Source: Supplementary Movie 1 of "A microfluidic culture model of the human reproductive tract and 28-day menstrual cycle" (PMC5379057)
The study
The authors build microfluidic platforms with circulating medium. In the five-tissue version (Quintet-MFP), mouse ovary is cultured with human fallopian tube, endometrium, ectocervix and liver tissues, under pituitary hormones dosed to mimic a 28-day cycle, and tissue condition and function are tested.

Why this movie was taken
It is one of two movies used to check cilia in the cultured human fallopian tube; this one is after 14 days in the platform (end of the FSH phase, the day of hCG stimulation). The explant, inner-layer epithelium with underlying stroma, was taken out for imaging. Single greyscale view on a spinning disk confocal system; no marker is described and it looks like unlabelled transmitted light. 50 frames, 10 ms exposure plus 10 ms readout, implying about 20 ms per frame and about 1 s in total. Wide-field images of this tissue used a ×100 oil objective. No scale bar or clock in the frames.

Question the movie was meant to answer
What are the cilia on the fallopian epithelium doing after 14 days of culture, and do they move?

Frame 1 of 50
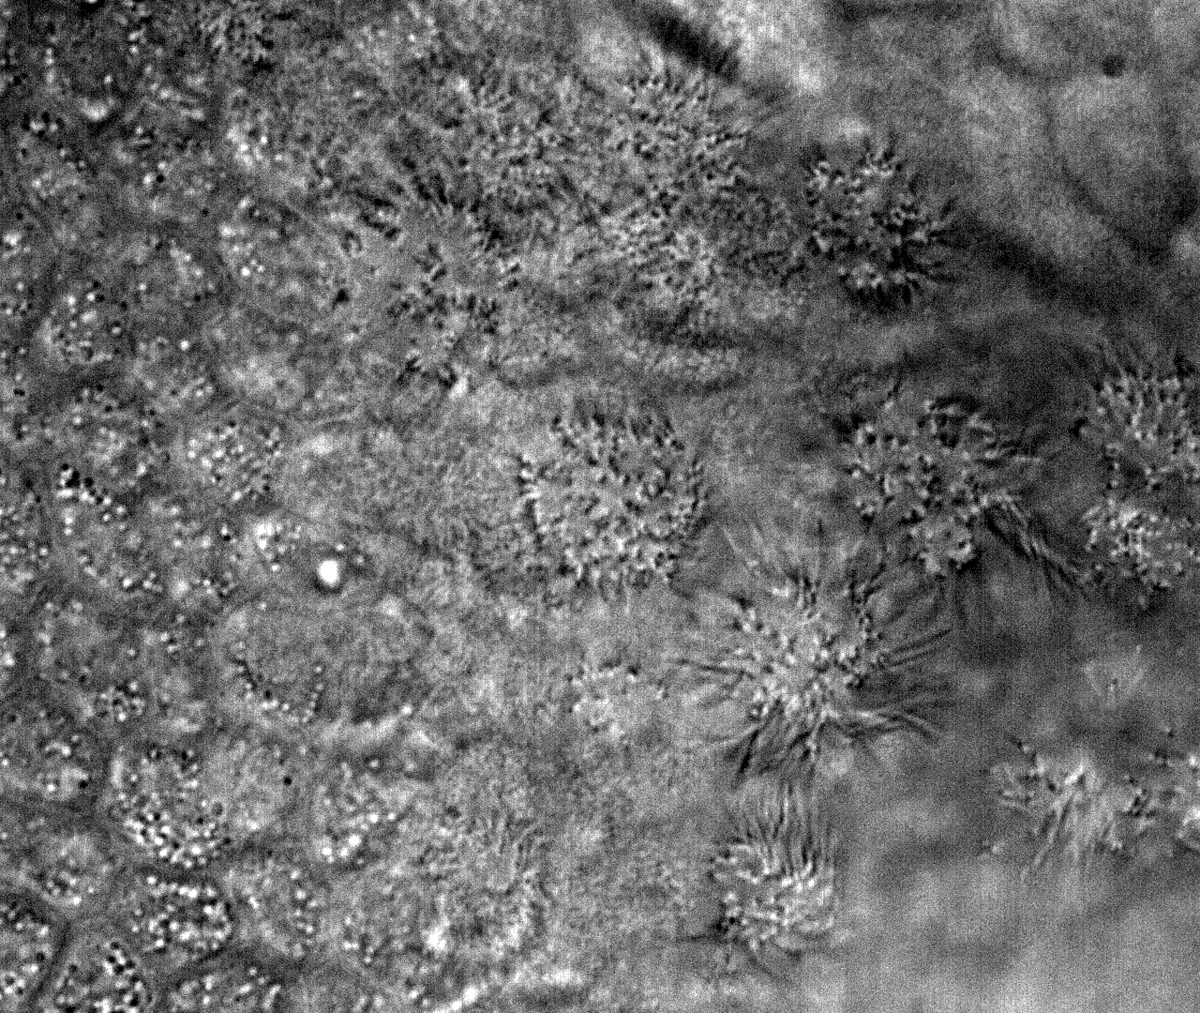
The inner lining of the human fallopian tube is facing us, and after 14 days on the chip it still carries multiciliated cells. Each bears a tuft of motile cilia; in this tissue generally, dynein arms slide the microtubule doublets of a 9+2 axoneme, burning ATP, to bend each cilium at roughly 5 Hz. Coordinated beating moves tubal fluid and helps carry the egg and embryo, while neighbouring secretory cells condition the fluid. Estradiol supports ciliation, and this explant comes from the end of the FSH phase, when the co-cultured ovary's follicles should be supplying it.

Separate tufts stand out by their refraction: some cells show their cilia nearly end-on as packed dots, others show long shafts splayed outward, so the axonemes remain long and numerous. The splay may reflect a moment in the stroke, or flattening under the coverslip. Between tufts lie smoother areas, probably non-ciliated cells or surfaces out of focus. On one side the focal plane seems to cut through cell bodies, with visible borders and refractile granules that could be secretory vesicles or lipid droplets.

A still frame shows that cilia persist, not that they beat. At about 20 ms per frame, a 5 Hz stroke would span some ten frames, so the coming frames can test this.

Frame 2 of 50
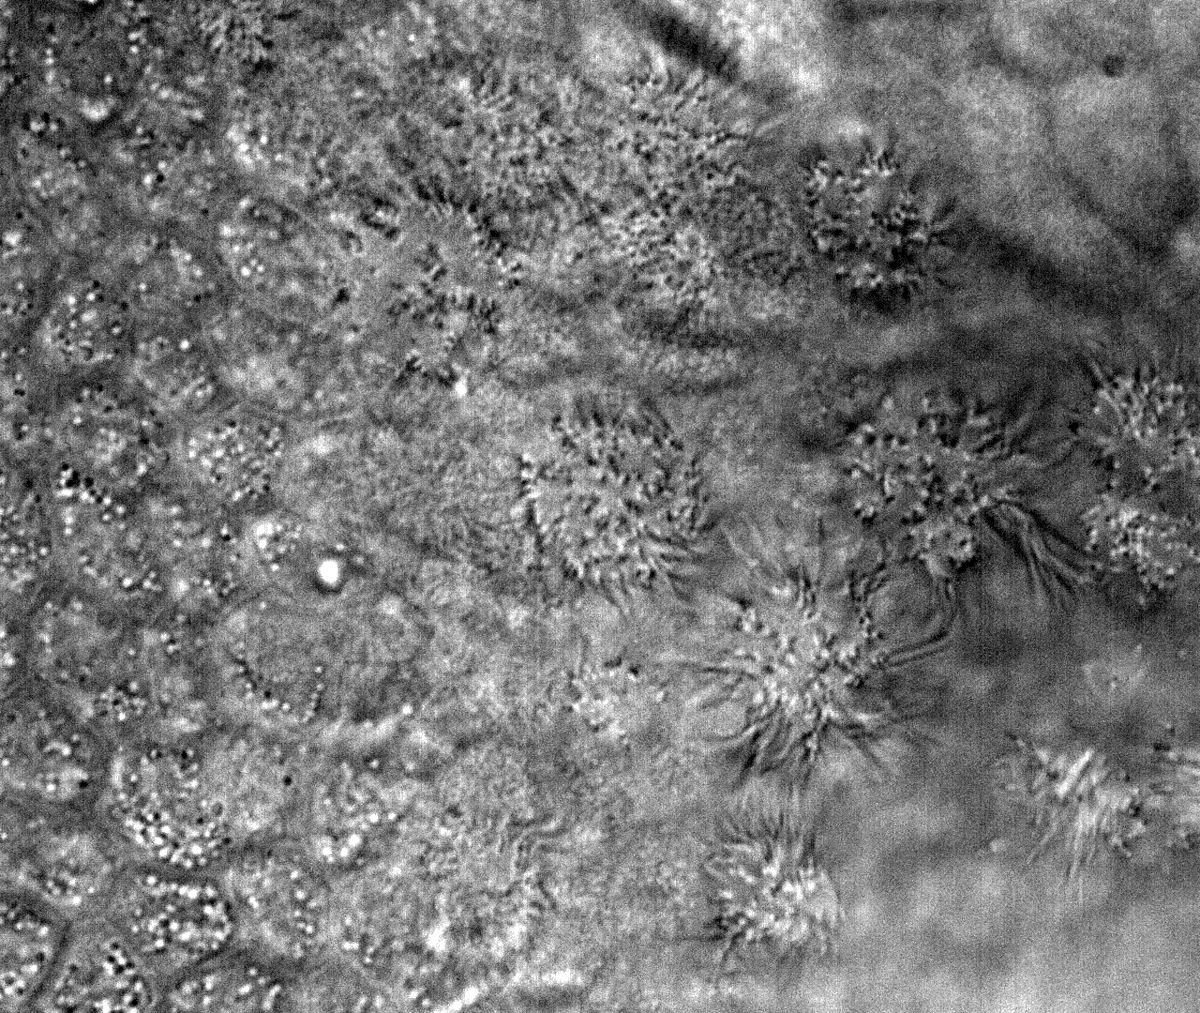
The cilia are moving: within about 20 ms, shafts on several cells have changed course and curvature while the cell borders and granules beside them stayed put. That rules out drift of the whole explant. The splayed tuft's lower outer bundle has swung away from its sideways reach, and the shafts above it now curve toward the next cell. On that neighbour, a bundle has spread into a longer, clearer fan, partly perhaps because more of it has come into focus.

The bending is largest along the shafts, while the packed dots near many tuft centres shift less, as expected if basal bodies anchor the cilia. Dynein-driven sliding, restrained at the base and by links between doublets, probably produces these bends. Flow from neighbouring cilia could push some shafts passively, but differing changes from cell to cell argue against one shared current. One interval cannot yet show a repeating stroke, its frequency or coordination.

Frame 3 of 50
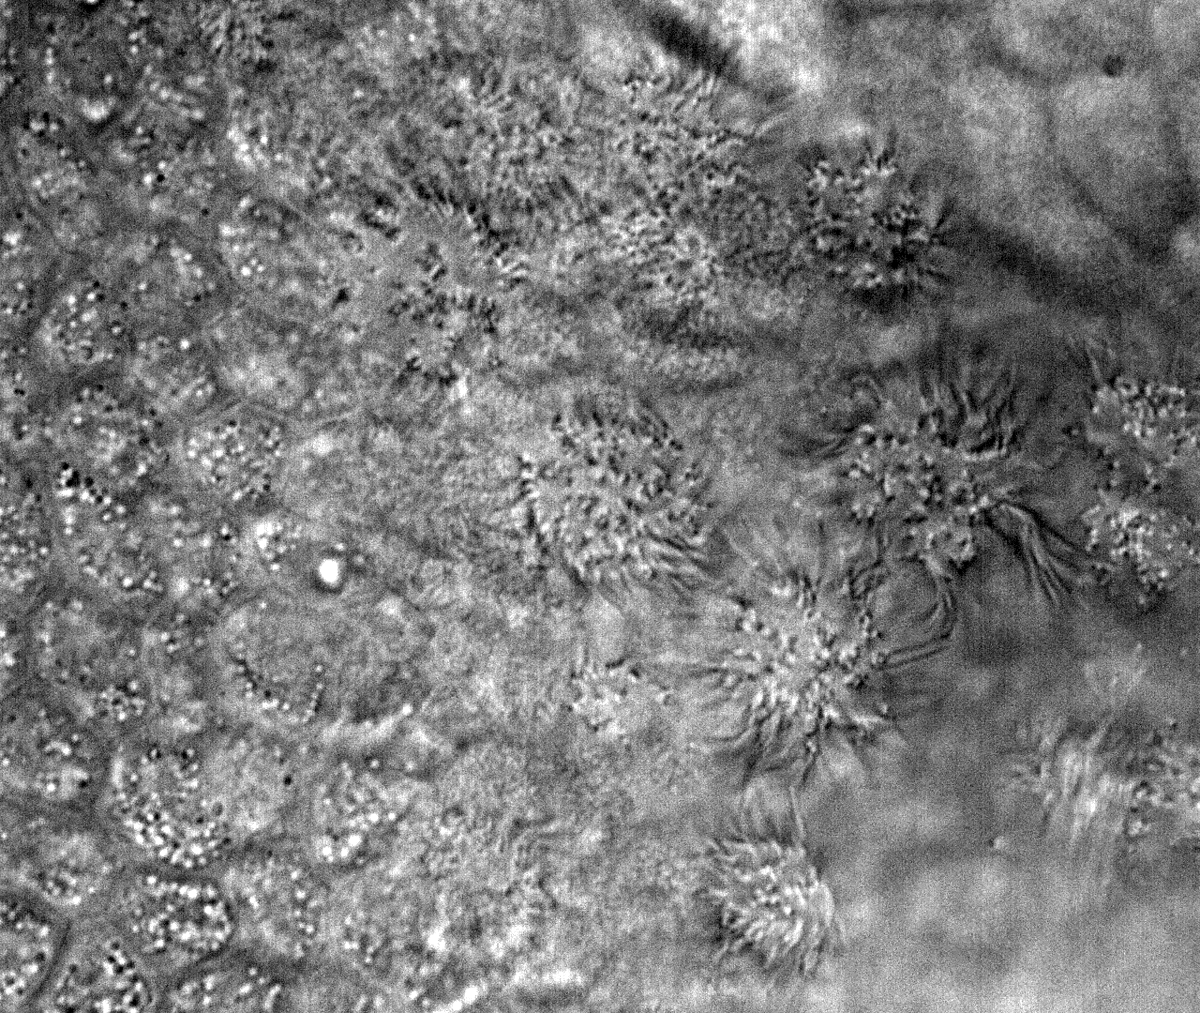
Cilia on the same cell are at different points of their movement. On the upper neighbour of the splayed tuft, shafts along the far margin and one flank have swung down into the focal plane, so cilia seen nearly end-on 20 ms ago now show as long, curved shafts. The fan on that cell's opposite side barely moved, and its central dots stayed in place, which again fits anchored basal bodies.

Such a split within one cell suggests that dynein activity is switched locally, cilium by cilium, rather than by one signal to the whole tuft. The still fan may be pausing between strokes or moving slowly; it could also be held by contact with neighbouring cilia or the coverslip. The curved shafts between this cell and the splayed tuft also changed little.

Farther out, another tuft's compact bundle has spread into longer, blurred shafts, probably sweeping fast enough to smear within the exposure, although defocus could contribute. No cilium has yet completed a visible return, so beat frequency remains open.

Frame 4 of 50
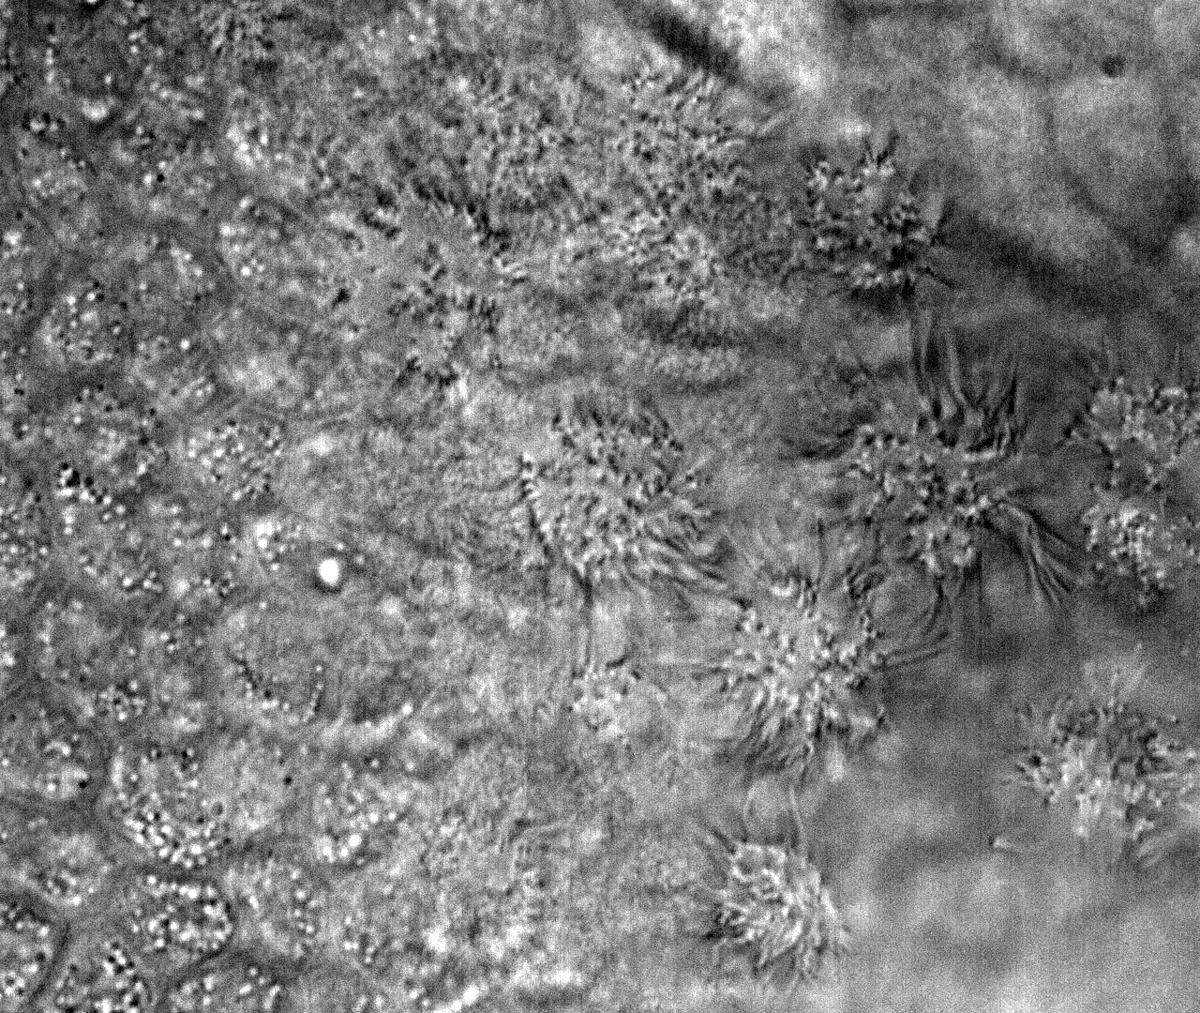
Cilia on the dense round tuft, which had been fairly quiet, are now sweeping outward. Shafts on its edge facing the splayed cell have lengthened into view, and a long, straight bundle now spans the gap to the small tuft below, although which of those two cells owns it is unclear. The upper neighbour's far-margin shafts have swung from curved to straighter and more outstretched, while its opposite fan has held its course for another 20 ms. That persistence favours a pause, slow phase or mechanical restraint, and again argues against one current pushing everything.

On the outlying tuft near the lower margin of the field, the long smear has given way to distinct dots and short shafts. Its fast sweep therefore probably lasted only a frame or two, though tilt out of focus could look similar. Rapid sweeps beside near-stationary shafts fit dynein-driven strokes at different phases, but no complete cycle can yet be followed.

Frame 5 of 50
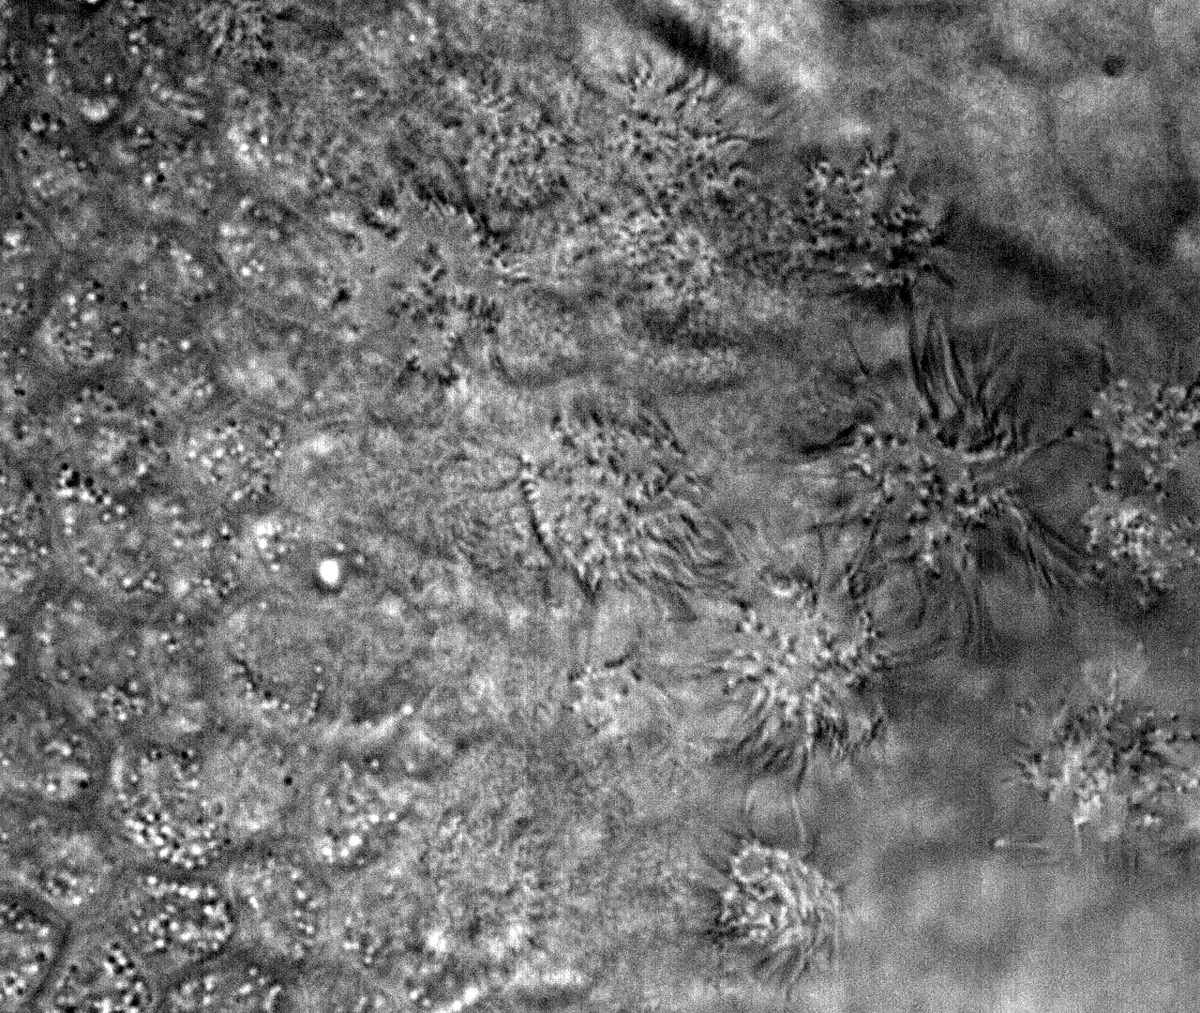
Cilia on the upper neighbour's fan side, which had been holding still, are now moving. The fan's curved bundle has straightened and spread outward toward the next tuft. Beside it, where there was only a faint streaked blur 20 ms ago, several long, gently curved shafts now hang into the gap. These shafts have probably slowed after a fast sweep, or swung into focus. The fan's pause was therefore not a permanent stall, which weakens lasting restraint by the coverslip and favours a slow or resting phase before dynein activity restarted bending.

The shafts the splayed cell held out sideways have faded from that position, while its attached dots stayed put. The dense round tuft's margin cilia have become more curved, and its long bundle toward the small tuft is less distinct, so that extension was brief. The small tuft at the lower margin now shows longer, curving shafts along one flank. Two thin shafts between it and the splayed cell barely moved. No cilium has been followed through a full cycle.

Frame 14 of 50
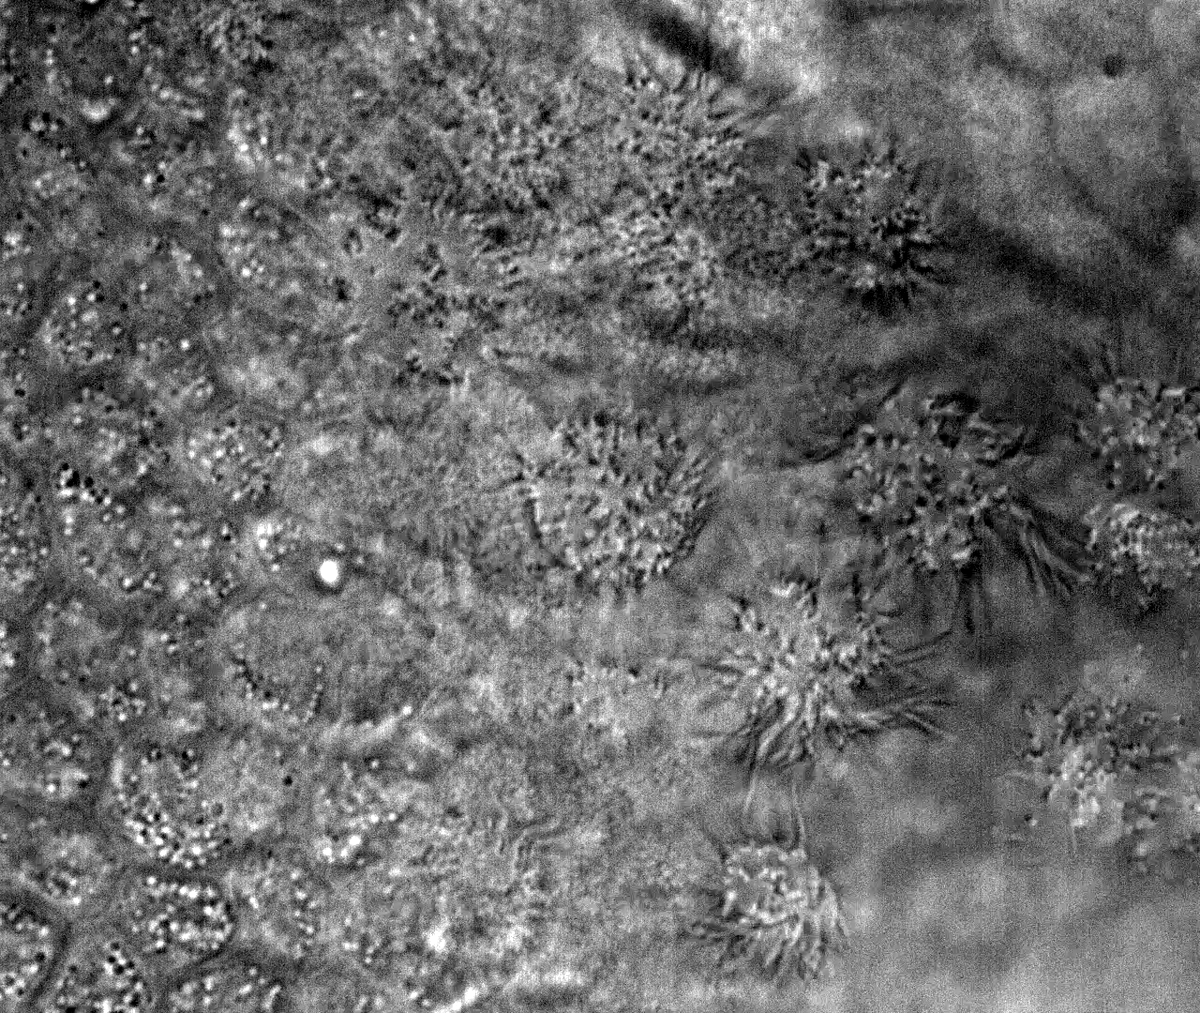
The cilia are now repeating their movements, which makes this active beating and not a single displacement. The upper neighbour's fan drew in by frame 6 and has swept out again by now toward the same next tuft. The splayed cell holds its sideways bundle out once more, as at the start. Both returned after about 13 frames, or 260 ms (3.8 Hz). The outlying tuft is quicker: smeared in frame 3, it blurred into long shafts again around frames 11–12 and is back to dots and short shafts, about nine frames or 180 ms after it last looked like this (5.5 Hz). One return each gives only a rough rate, and extra strokes in between cannot be excluded, but the values bracket the roughly 5 Hz usual for tubal cilia.

The small tuft at the lower margin threw long shafts toward the splayed cell and withdrew them, while the upper neighbour's far-margin shafts folded in and the dense round tuft's became short. These tufts are therefore at different phases, with no clear travelling wave. Cell borders and granules held still, so anchored axonemes are probably still being bent by ATP-fuelled dynein after 14 days.

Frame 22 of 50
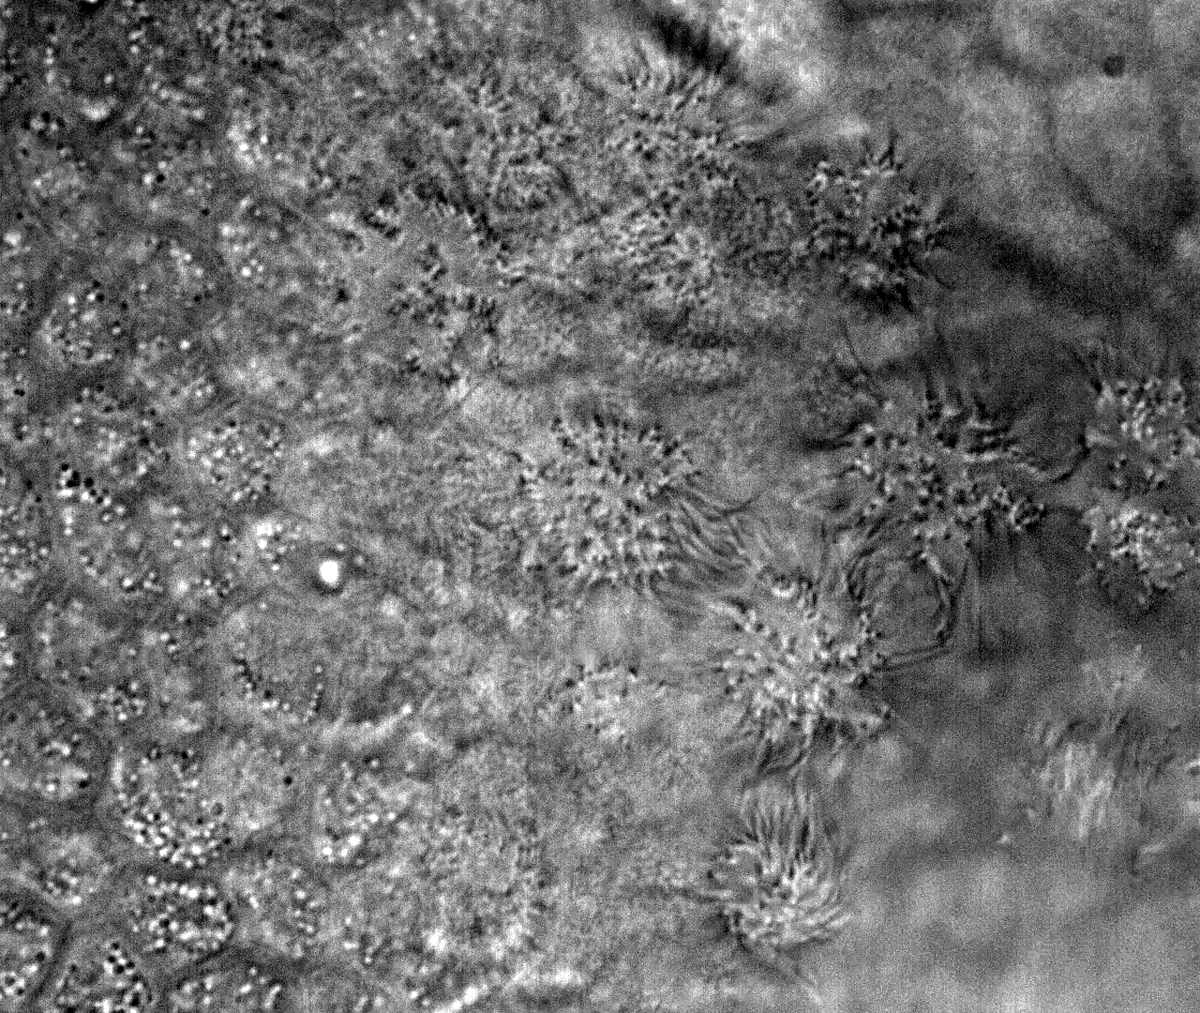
The cilia keep beating, and their rhythm is now better supported. The outlying tuft has smeared into long shafts for a third time, after frames 3 and 11–12, so it recurs about every 180–190 ms, or 5–6 Hz. Other cilia don't keep that beat: the upper neighbour's fan stayed out from about frame 13 to 18, then drew in to dots, as it had been out from frames 1 to 5. That fits a slower cycle of about 260 ms, in which the shafts are held out for nearly half the time.

Cilia within one sector of a cell now bend together. The dense round tuft has extended a parallel, curved bundle toward the splayed cell, and the small tuft has raised a parallel sheaf toward it. Aligned basal bodies and fluid coupling could produce this, but neither is visible, and no wave crosses the field.

One pair of the splayed cell's shafts hardly moved and now appears to meet a neighbour's curved shafts, so contact may be restraining it. Cell borders and granules are unchanged, so the anchoring epithelium remains steady.

